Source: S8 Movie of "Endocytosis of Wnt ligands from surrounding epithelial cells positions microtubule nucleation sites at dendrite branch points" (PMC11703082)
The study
The authors use live imaging and genetics in Drosophila larvae to ask whether Wnt ligands from surrounding cells and endocytosis influence microtubule nucleation in the dendrites of the sensory neuron ddaE (a Class I dendritic arborization neuron).

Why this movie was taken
It belongs to a set in which tagged Wnt signalling proteins were expressed with markers of membrane compartments and their positions compared. A ddaE neuron in a living larva expresses UAS-Axin-GFP (green; Axin is a Wnt pathway scaffolding protein) and UAS-Rab5-RFP (red; Rab5 marks early endosomes), both driven by 221-Gal4. Both are overexpressed; green and red signal in the same pixels looks yellow. No injury or drug treatment is mentioned. Single merged panel; the white arrowhead was added by the authors to label one Rab5-RFP punctum. The caption heading swaps the two tags, but its text and the labels in the frames agree on Axin-GFP and Rab5-RFP. The printed clock runs from 0 to 35 s over 36 frames, about 1 s apart. Scale bar 5 µm.

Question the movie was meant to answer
How are Axin-GFP and Rab5-RFP distributed relative to each other in the dendrite, and does this change over time?

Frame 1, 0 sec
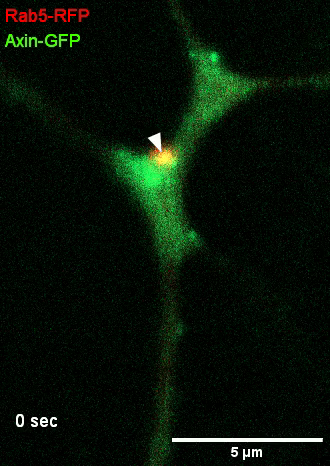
This ddaE sensory neuron is resting in an intact larva, and its dendrite divides at two nearby triangular branch points. These junctions matter because fly dendrites lack a centrosome to organise their microtubules. Earlier work in these neurons found that nucleation occurs locally, with γ-tubulin enriched at branch points and Wnt pathway proteins, including Axin, helping to position it. In canonical signalling, Wnt binding to Frizzled and its co-receptor brings Dishevelled and Axin to the membrane; endocytosis can then carry such complexes into Rab5-positive early endosomes, which could serve as platforms for nucleation. The movie tests whether Axin stays with such an endosome over half a minute.

At the start, Axin-GFP fills the cytoplasm of both junctions and extends faintly into the branches, so much of it is probably soluble, as expected with overexpression. It also concentrates in a patch about 1 µm across within the larger junction. Rab5-RFP marks one prominent compartment in the crotch of that junction, where the signals overlap strongly, though a rim is mainly Rab5 and the brightest Axin lies just beside it. Axin is therefore at or very near this endosome but not confined to it; light microscopy cannot distinguish membrane binding from close packing. Small Axin spots elsewhere lack obvious Rab5.

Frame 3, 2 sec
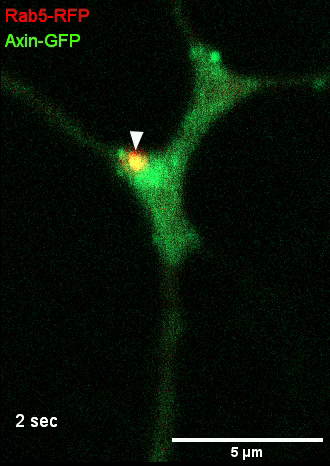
The Rab5 endosome shifts quickly within the larger branch point and appears to take Axin with it. Between 0 and 1 s the Rab5-RFP compartment leaves the crotch and reappears about 1 µm away, at the mouth of the side branch, then barely moves by 2 s. About 1 µm/s is within the range of kinesin or dynein and fast for free diffusion of so large a compartment, so a short motor-driven run followed by a pause is probable. Only one Rab5 compartment is visible in each frame, so a swap with a second endosome through focus is possible but less likely.

Axin-GFP overlaps Rab5 at the new site, while Axin at the vacated crotch falls to roughly the level of the surrounding cytoplasm. This makes chance overlap with a fixed Axin deposit less likely and favours Axin riding on the endosome, although a small Axin spot only about 0.4 µm away, at the side-branch mouth, adds some signal. A second small Axin spot, without obvious Rab5, becomes visible beside the vacated site, near the base of the connecting branch; the endosome may have hidden it at 0 s. The broad Axin patch stays in the middle of the junction, a separate, more stationary pool.

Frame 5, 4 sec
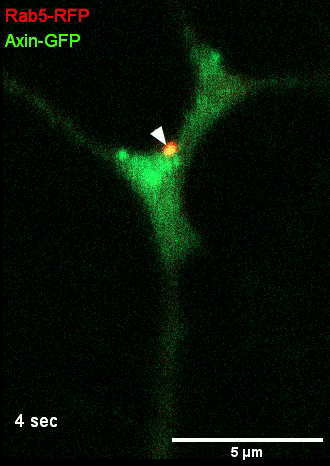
The endosome reverses and crosses back past its starting point, again carrying Axin. It stays at the mouth of the side branch through 3 s, then by 4 s lies about 1.3 µm away, at the base of the connecting branch and roughly 0.4 µm beyond where it began. This pause and fast return fit bidirectional transport. Mature fly dendrites contain almost only minus-end-out microtubules (PMC7067398), so opposing motors on one endosome are the simplest cause, although tracks from three branches could meet in a junction; the movie shows neither motors nor microtubules.

Axin-GFP overlaps Rab5-RFP at the new site, where the cytoplasm holds little Axin, so local background explains the overlap less well than at the side-branch mouth. Repeating this in the opposite direction strengthens the case that Axin is attached to the moving endosome. The Rab5-rich rim faces the same way at both sites, so a slight offset between channels could explain it.

The broad Axin patch stays put, and small Axin spots remain at the side-branch mouth and beside the connecting branch without obvious Rab5. Endosomes therefore hold only part of this overexpressed Axin.

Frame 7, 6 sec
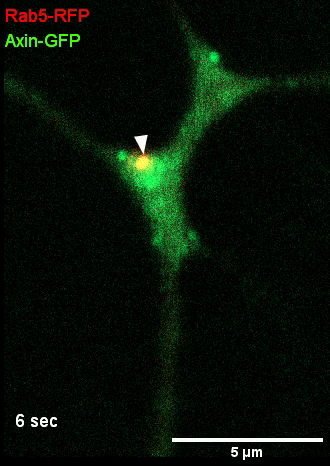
The endosome waits at the base of the connecting branch through 5 s, then makes a third quick move: by 6 s it lies about 1.1 µm away, toward the side branch and against the edge of the broad Axin patch. Pauses broken by steps of about 1 µm within a second, now out, back and out again, fit an early endosome held near the branch point by motors that alternate in direction, though neither motors nor microtubules are labelled.

Axin-GFP again overlaps Rab5-RFP, and the vacated site keeps no bright Axin, so the two have now relocated together three times. The overlap looks fuller here, but Axin-rich cytoplasm around the endosome and sharper focus could contribute, so this need not mean new recruitment.

The small Axin spot at the side-branch mouth remains separate from Rab5. Others stand out along the junction's lower flanks, also without obvious Rab5; one was already visible at 0 s, so a slight focus change is the likeliest reason they show again.

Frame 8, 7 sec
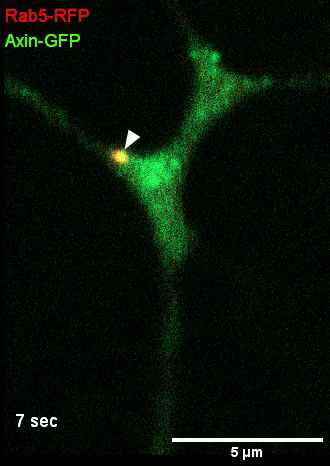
The endosome keeps going outward, moving another 0.7 to 0.8 µm from the edge of the Axin patch to the mouth of the side branch. The last two seconds therefore look like one outward excursion in two steps, as expected if motors keep pulling the endosome along a track, though no track is labelled.

Strong Axin-GFP still overlaps Rab5-RFP, and the vacated site falls to the level of nearby cytoplasm. This step is weaker evidence for Axin riding along, because the small Rab5-poor Axin spot already sat almost exactly where the endosome now stops. That spot is no longer separately visible; it may be hidden by the endosome, docked with it, or gone elsewhere.

The broad patch remains in the junction, again without concentrated Rab5. The flank spots fade, while the spot near the connecting branch returns where it was at 1–3 s and a second spot returns in the upper junction. Returning in place points to focus or overlap with the endosome rather than new assemblies.

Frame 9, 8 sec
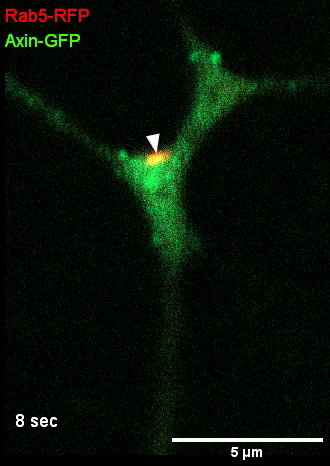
The endosome reverses again, travelling about 1.2 µm from the side-branch mouth back to the crotch within a second. It retraces most of the path of its earlier return but stops about 0.5 µm short of the base of the connecting branch, where it waited at 4–5 s. Repeated travel along the crotch membrane suggests that one track joins the side branch to the connecting branch, probably worked by opposing motors; neither is labelled.

Axin-GFP again overlaps Rab5-RFP on arrival. A small Rab5-poor Axin spot is visible once more at the side-branch mouth, so the endosome most likely covered or briefly touched it at 7 s without carrying it off. Some of the overlap at 7 s may therefore have come from that spot, while the Axin now at the crotch is better evidence for an endosome-associated pool.

The endosome looks stretched along the crotch membrane, about 0.8 by 0.4 µm, with its far end richer in Rab5. It could be pulled along a track, still moving during the scan, or two compartments side by side. The broad patch and the paired spots in the upper junction remain without concentrated Rab5.

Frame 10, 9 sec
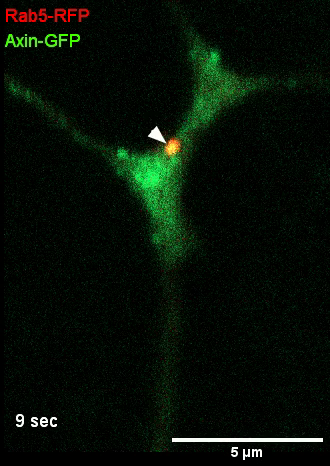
The endosome carries on in the direction of its last run, moving another 0.6 µm along the crotch membrane to the base of the connecting branch. It comes back to within 0.1 µm of its 4–5 s position, about 1.7 to 1.8 µm from the side-branch mouth. It has thus made the same trip twice, from one branch entrance to the other, which suggests shared stopping places joined by one track, although the endosome also halts in between. A motor pulling it along that track is probable; neither is labelled.

The endosome has become compact and round, having moved the way its Rab5-rich end pointed at 8 s. That favours stretching under pull or motion during the scan over two side-by-side compartments, although one of a pair could have left focus.

Axin-GFP still overlaps Rab5-RFP, with a Rab5-rich rim, and the vacated crotch keeps no bright Axin. Because the cytoplasm here holds less Axin, about half the level seen at the endosome, the overlap is harder to blame on surroundings. The broad patch and side-branch spot stay behind, still without obvious Rab5.

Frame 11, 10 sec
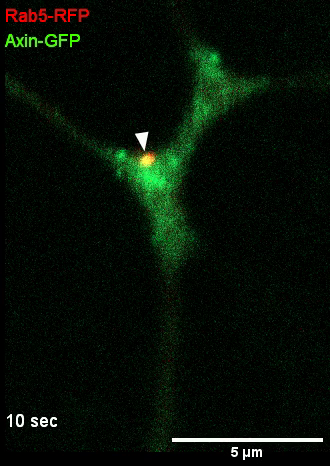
The endosome reverses again, moving about 0.9 µm from the base of the connecting branch back toward the side branch, and stops against the edge of the broad Axin patch, near its 6 s position. Reversing at an intermediate site again fits competing motors, or a switch between microtubules, better than steady one-way delivery, though neither is labelled.

Axin-GFP still overlaps Rab5-RFP strongly, but the Axin-rich surroundings make this weaker evidence for attachment than at 9 s. The Axin spot near the connecting branch shows again about 0.5 µm from the vacated site, without obvious Rab5. It stood in the same place at 1–3 and 7 s, each time with the endosome away, so the endosome probably obscured it rather than shedding it.

The Rab5-rich end still faces the connecting branch although the endosome has moved away from it, so its orientation at 8–9 s says little about pulling; a fixed channel offset or lasting membrane asymmetry is likelier.

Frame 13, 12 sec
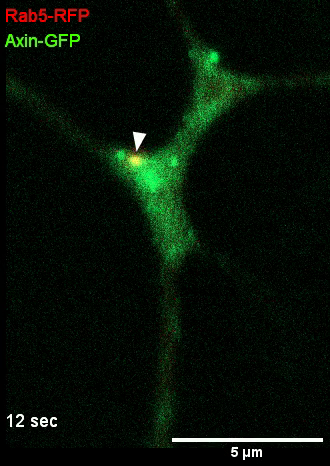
The endosome slows from runs to a creep, drifting about 0.4 µm toward the side branch in two seconds, with most of that in the second one. After several steps near 1 µm/s, this could mean weakly engaged or opposed motors, tethering, or diffusion in crowded cytoplasm; the movie cannot separate these. Such small, continuous displacement also makes it easier to follow as one endosome.

Axin-GFP stays overlapped with Rab5-RFP throughout, now about 0.5 µm from the side-branch Axin spot, which remains distinct and without obvious Rab5. The Axin spot near the connecting branch persists and sharpens as the endosome moves away, so it is a separate structure. A flank branch also becomes visible, so better focus may explain this sharpening rather than Axin accumulation.

The Rab5-rich end largely disappears by 11 s, leaving a rounder endosome. This weakens my suggestion of a fixed channel offset or lasting asymmetry; changing shape, rotation or motion between channel scans could contribute.

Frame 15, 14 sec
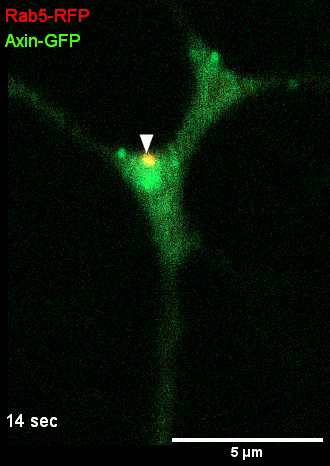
The endosome turns back from the side branch, moving about 0.3 µm toward the crotch in the first second and only about 0.1 µm in the next. This small reversal extends the creeping seen since 10 s. Weak or opposed motor pulling, a loose tether and confined diffusion all remain possible, but such short steps favour one endosome being followed.

Axin-GFP stays overlapped with Rab5-RFP as the endosome moves away from the side-branch Axin spot, widening the gap from about 0.5 to 0.9 µm. That spot does not follow, which further supports a separate pool. The endosome now sits against the broad Axin patch, so some overlap could be blur from it. By 14 s the endosome looks relatively richer in Rab5, especially along one side; rotation, focus or channel timing could explain this without Axin loss.

The Axin spot near the connecting branch fades while another, without obvious Rab5, appears in an outer branch of the upper junction; the fine flank branch dims too, so a focus shift is likely.

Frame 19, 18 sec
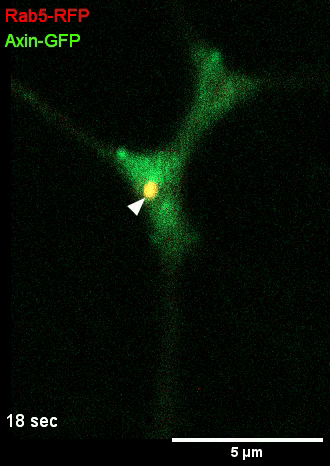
The endosome leaves the crotch membrane and crosses the larger branch point toward its long third branch, a new direction for it. It barely moves through 16 s, advances about 0.3 µm by 17 s, then covers 0.6 to 0.7 µm by 18 s, ending at the opposite side of the broad Axin patch. Speeding up from a near-standstill suggests a motor engaging after a weakly held or tethered phase, probably on a differently oriented microtubule, though neither is labelled.

Axin-GFP stays overlapped with Rab5-RFP throughout, and the fuller overlap by 17–18 s argues against lasting Axin loss at 14 s. At 17 s the surrounding patch could add signal, but at 18 s the endosome sits beyond its brightest part, making attachment more convincing. The patch is dimmer and more diffuse by 18 s; outer branches fade too, so a focus change is likelier than uptake of its Axin. The side-branch spot stays put, and another Axin spot without obvious Rab5 appears lower in the junction at 16 s, then blurs.

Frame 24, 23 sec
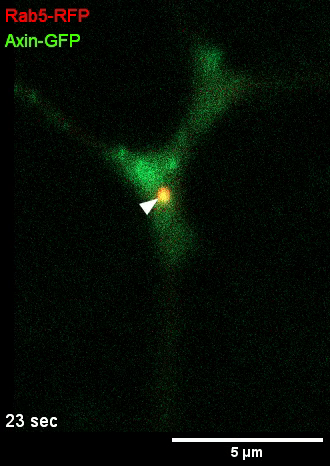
The endosome does not continue its run down the long third branch but stalls at that branch's neck. It shifts sideways by about 0.2 µm, edges forward by about 0.3 µm by 20 s, then barely moves and slips back slightly by 23 s, about 0.5 µm from its 18 s position. If a motor engaged before 18 s, as I suggested, it did not sustain the run. Detachment, opposing motors or a tether could each explain the stall.

Axin-GFP still overlaps Rab5-RFP. The endosome now sits in dimmer cytoplasm, about 0.8 µm from the centre of the broad Axin patch, and holds about twice the Axin seen at this site when the endosome is elsewhere, so patch blur explains the overlap less well and attachment is more convincing. A Rab5-rich rim returns, but its position varies, so it does not clearly indicate Axin loss.

The broad patch, the upper junction and its Axin spot all dim steadily while the endosome's own signal holds up. A slow focus drift accounts for this better than loss of Axin from the patch. The side-branch spot persists but dims, and an Axin spot near the connecting branch becomes visible again, both without obvious Rab5.

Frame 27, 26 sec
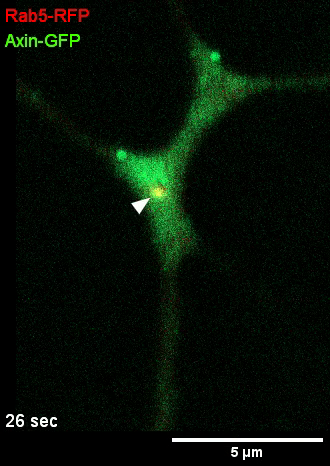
The endosome stays stalled at the neck of the long branch through 24 s, then moves in small steps: about 0.3 µm back toward the middle of the junction by 25 s, and a similar distance sideways by 26 s. It ends only 0.2 to 0.3 µm from where it began, against the broad Axin patch. Such short, direction-changing steps fit a loose tether, opposing motors or confined diffusion better than renewed transport.

Axin-GFP stays overlapped with Rab5-RFP. The endosome looks fainter and blurred at 25 s, and relatively poorer in Rab5 at 26 s, but Axin throughout the dendrite also dims and then brightens as thin branches sharpen. A focus change therefore explains this better than Rab5 loss or Axin recruitment, and Axin-rich cytoplasm again weakens the overlap as evidence of attachment.

The side-branch Axin spot returns sharply where it was, so its dimming was probably focal. Another appears in the upper junction; neither has obvious Rab5. The spot near the connecting branch is no longer distinct, perhaps lying at another depth.

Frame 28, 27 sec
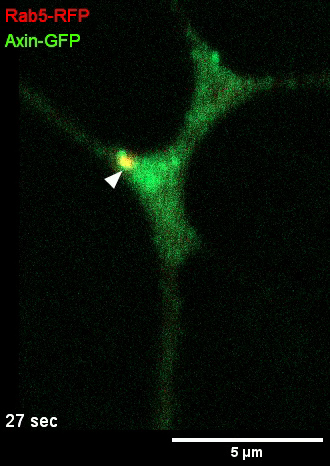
The endosome abruptly breaks out of its stall and travels about 1.4 to 1.5 µm within a second, from beside the broad Axin patch back to the side-branch mouth. This is its longest single step so far. Confined diffusion is an unlikely cause of so large a jump, so a motor-driven run is probable, and any tether that held the endosome since about 19 s must have been reversible. Exchange of two endosomes through focus could look the same.

Axin-GFP strongly overlaps Rab5-RFP on arrival, while the vacated site falls to the level of nearby cytoplasm, again as expected if Axin rides along. The Rab5-poor side-branch spot stays put and still protrudes beside the endosome, so the two now touch or lie too close to separate fully. It could add some Axin signal, but contact does not show fusion or transfer. The broad patch stays behind, and the Axin spot near the connecting branch reappears, consistent with a focus change having hidden it.

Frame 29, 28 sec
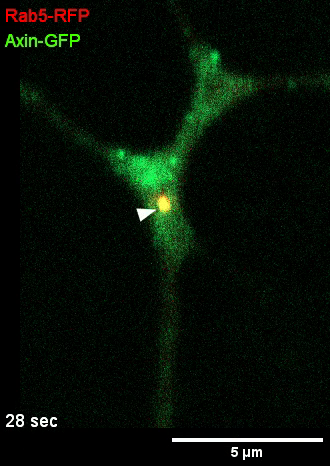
The endosome reverses at once and crosses the whole junction, covering about 1.9 µm in a second, from the side-branch mouth to the neck of the long third branch. This exceeds the 27 s step and lands about 0.2 µm from where the endosome stalled at 20–23 s, so it seems to revisit that neck. In cultured human cells Rab5 endosomes average 1–2 µm/s over long microtubule-based runs, with bursts several times faster (PMC3167862), so a motor-driven run is well within reach. No intermediate position is seen, but each frame holds only one Rab5 compartment and other structures keep their focus, so exchange of two endosomes is the less likely reading.

Axin-GFP overlaps nearly all of the Rab5-RFP compartment, leaving a thin Rab5-rich edge facing the broad patch. The surrounding cytoplasm is dimmer than the patch, so the overlap is good evidence for attachment. The side-branch Axin spot stays in place, again without obvious Rab5, so its contact at 27 s was brief or only apparent and did not end in lasting fusion. The broad patch also stays put.

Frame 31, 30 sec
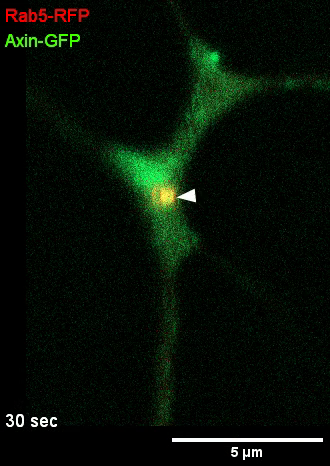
The endosome stops running and settles at the neck of the long third branch, slipping about 0.25 µm back toward the broad Axin patch by 29 s and hardly moving by 30 s. After two runs of 1.4–1.9 µm, this second halt near the 19–24 s stall site suggests that something at the neck holds it, perhaps a tether, crowded microtubule ends or opposed motors; none is labelled, and two visits could be coincidence.

Axin-GFP still overlaps Rab5-RFP in the core. By 30 s the endosome looks dimmer and wider, with a Rab5-rich halo, but the side-branch and connecting-branch Axin spots vanish together while a fine flank branch appears. A focus change therefore explains the halo better than swelling or Axin loss, and the missing spots have probably not dispersed. The upper-junction Axin spot stays sharp and without obvious Rab5, so the Rab5-poor pool persists.

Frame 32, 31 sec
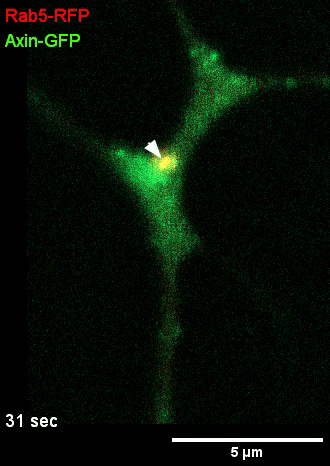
The endosome breaks its second stall and runs about 1.1 µm in a second, from the neck of the long third branch back to the crotch, within about 0.2 µm of where it began at 0 s and just short of the connecting branch. Whatever holds it at the neck therefore releases within a few seconds, as expected of a weak tether or balanced motors. A step this abrupt after near-stillness is probably motor-driven, though no motor is labelled.

Axin-GFP strongly overlaps Rab5-RFP on arrival, and the vacated neck falls to the level of nearby cytoplasm, again as if Axin rides along. The adjoining broad Axin patch may add some signal. The endosome now looks elongated, with a thin Rab5-rich fringe toward the crotch membrane; motion during the scan or a channel offset could cause both.

The side-branch Axin spot reappears in place without obvious Rab5, confirming that it had not dispersed at 30 s. The connecting-branch spot is not separately visible; its usual place is only about 0.3 µm away, so it probably merges with the endosome's signal and adds to the elongated Axin.

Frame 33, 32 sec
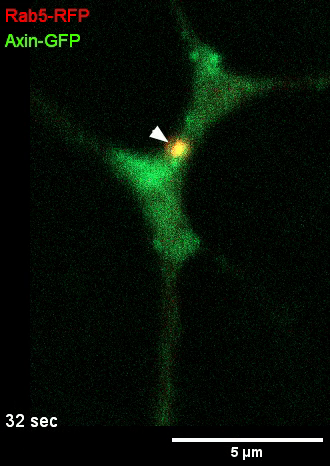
The endosome keeps going in the direction of its last run, moving about 0.6 µm from the crotch into the entrance of the connecting branch, about 0.2 µm beyond its 4–5 and 9 s stopping place. Two successive steps toward this branch, at about 1.1 and then 0.6 µm/s, suggest a motor-driven excursion on a microtubule entering it, though neither is labelled. The shorter step also makes it easier to follow as one endosome.

Axin-GFP fills the endosome's core while the surrounding cytoplasm is dim and the broad Axin patch stays behind, so this is among the clearer evidence that Axin travels with it. The endosome is now round, so its elongation at 31 s was temporary. Its Rab5-rich halo could be membrane with less Axin, but blur or channel differences are as likely.

A faint Axin spot without obvious Rab5 shows about 0.5 µm behind it, where the connecting-branch spot has stood in earlier frames, so it has probably been uncovered rather than shed. The side-branch spot fades as flank structures sharpen, consistent with another focus shift.

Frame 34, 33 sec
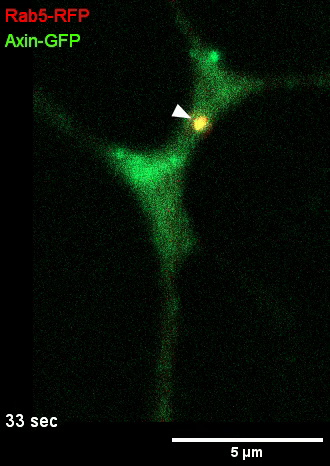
The endosome leaves the larger branch point altogether, travelling about 1.1 µm along the connecting branch to the threshold of the upper junction. This is its third successive step in one direction, about 2.8 µm in three seconds, and its most sustained excursion so far. A motor running on a microtubule that links the two branch points is the likeliest cause, though neither is labelled. A path this orderly also makes exchange of endosomes through focus less plausible, and shows that holding near the larger junction was not permanent.

Axin-GFP again fills the Rab5-RFP core, now more than 2 µm from the broad Axin patch, so patch blur cannot explain the overlap; Axin very probably travels with the endosome. The Rab5-rich edge is thinner and now mostly on another side, so it remains uninformative.

The Axin spot left behind sharpens in place without obvious Rab5, favouring the uncovered connecting-branch spot over shedding. The side-branch spot returns while flank structures fade, again suggesting a focus shift.

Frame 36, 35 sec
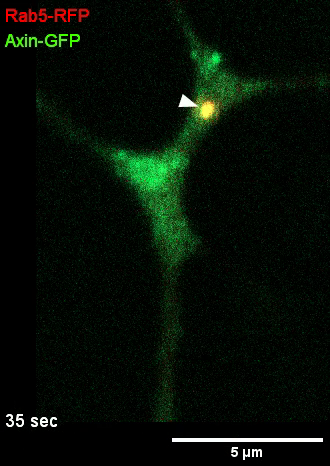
The endosome finishes its run to the upper branch point and stops, advancing about 0.5 µm in the first second to the junction's mouth, then hardly moving relative to the dendrite through 35 s. Over the last five seconds it has therefore passed from one branch point to the other. The halt could mean motor detachment, opposing motors or a local tether, but one second of stillness cannot show whether it will stay.

Axin-GFP still fills the Rab5-RFP core, far from the broad Axin patch left behind. The faint Rab5-rich halo widens slightly, which blur could explain. The connecting-branch Axin spot softens while paired spots in the upper junction sharpen, again suggesting a focus shift.

Over the movie, a highly mobile Rab5 endosome very probably carries Axin with it, while other Axin stays in cytoplasm and in Rab5-poor spots. Both proteins are overexpressed and nucleation is not labelled, so whether this endosome nucleates microtubules remains open here.

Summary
The ddaE dendrite holds overexpressed Axin in at least three pools: dispersed cytoplasmic Axin concentrated around branch points, small Rab5-poor spots, and Axin on or very near a mobile early endosome. From 0 to 10 s the endosome shuttles within the larger junction between the side-branch mouth and the base of the connecting branch, pausing at both (1–3 and 4–5 s) and at places between, often in steps near 1 µm. It creeps from 10 to 17 s, crosses the junction by 18 s and stalls at the neck of the long branch. Jumps of about 1.5 and 1.9 µm follow at 27 and 28 s, then a second stall. From 30 to 34 s it travels about 3.3 µm, first back across the junction, then along the connecting branch to the upper junction, where it stops. Opposing microtubule motors with intermittent tethering probably produce this pattern; neither is labelled. Only one Rab5 compartment is visible in every frame, so exchange of endosomes through focus is unlikely. Axin accompanies Rab5 at every position, while the broad Axin patch stays behind. Most brightness changes elsewhere look focal, including a slow dimming from about 17 to 25 s that reverses within a second.

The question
The movie answers this clearly for the marked endosome and partly for the dendrite. Axin-GFP overlaps the Rab5-RFP punctum from 0 to 35 s, while Axin also fills the cytoplasm and forms spots without obvious Rab5. The endosome's position changes repeatedly, but its association with Axin does not visibly change. At all but one position (6 s, beside the patch), Axin is higher with the endosome present than at any time it is more than 0.8 µm away. The best evidence is at 4–5, 9, 20–24, 28–30 and 32–35 s, when the endosome holds about twice the Axin otherwise found there. This agrees with earlier work placing Axin on Rab5 endosomes in these dendrites, where new microtubules can start from Rab5 puncta (PMC7067398). Limits are one punctum, overexpression, one-second gaps and a merged display. Rab5-free Axin spots argue against Axin signal leaking into the Rab5 channel; leakage the other way is not excluded. Membrane binding and nucleation remain untested.

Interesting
1. The endosome repeatedly reverses in the larger junction and stalls twice at the long-branch neck (19–26 and 28–30 s). Mature fly dendrites have almost only minus-end-out microtubules (PMC7067398), so opposing motors, weak tethers or a choice between tracks from different branches are likelier than mixed polarity within one branch. I am confident of the pauses, less so of a special site. Faster imaging of many endosomes with EB1 comets, plus dynein or kinesin knockdown, would test this.

2. Axin spots at the side-branch mouth and beside the connecting branch recur in place without obvious Rab5, even after the endosome reaches the first at 7 and 27 s and passes the second at 31–32 s. They could be Axin assemblies, another compartment or plasma-membrane Axin. Their persistence is fairly certain, their identity unknown. Endogenously tagged Axin, FRAP, DIX-domain mutants and other membrane markers could distinguish these.

3. One Axin-bearing endosome apparently passes between branch points (31–34 s). Junctions might share signalling or nucleation platforms; this is speculative from one event. Photoconverting Rab5 at one junction, while tracking γ-tubulin and new EB1 comets at the other, would test it.

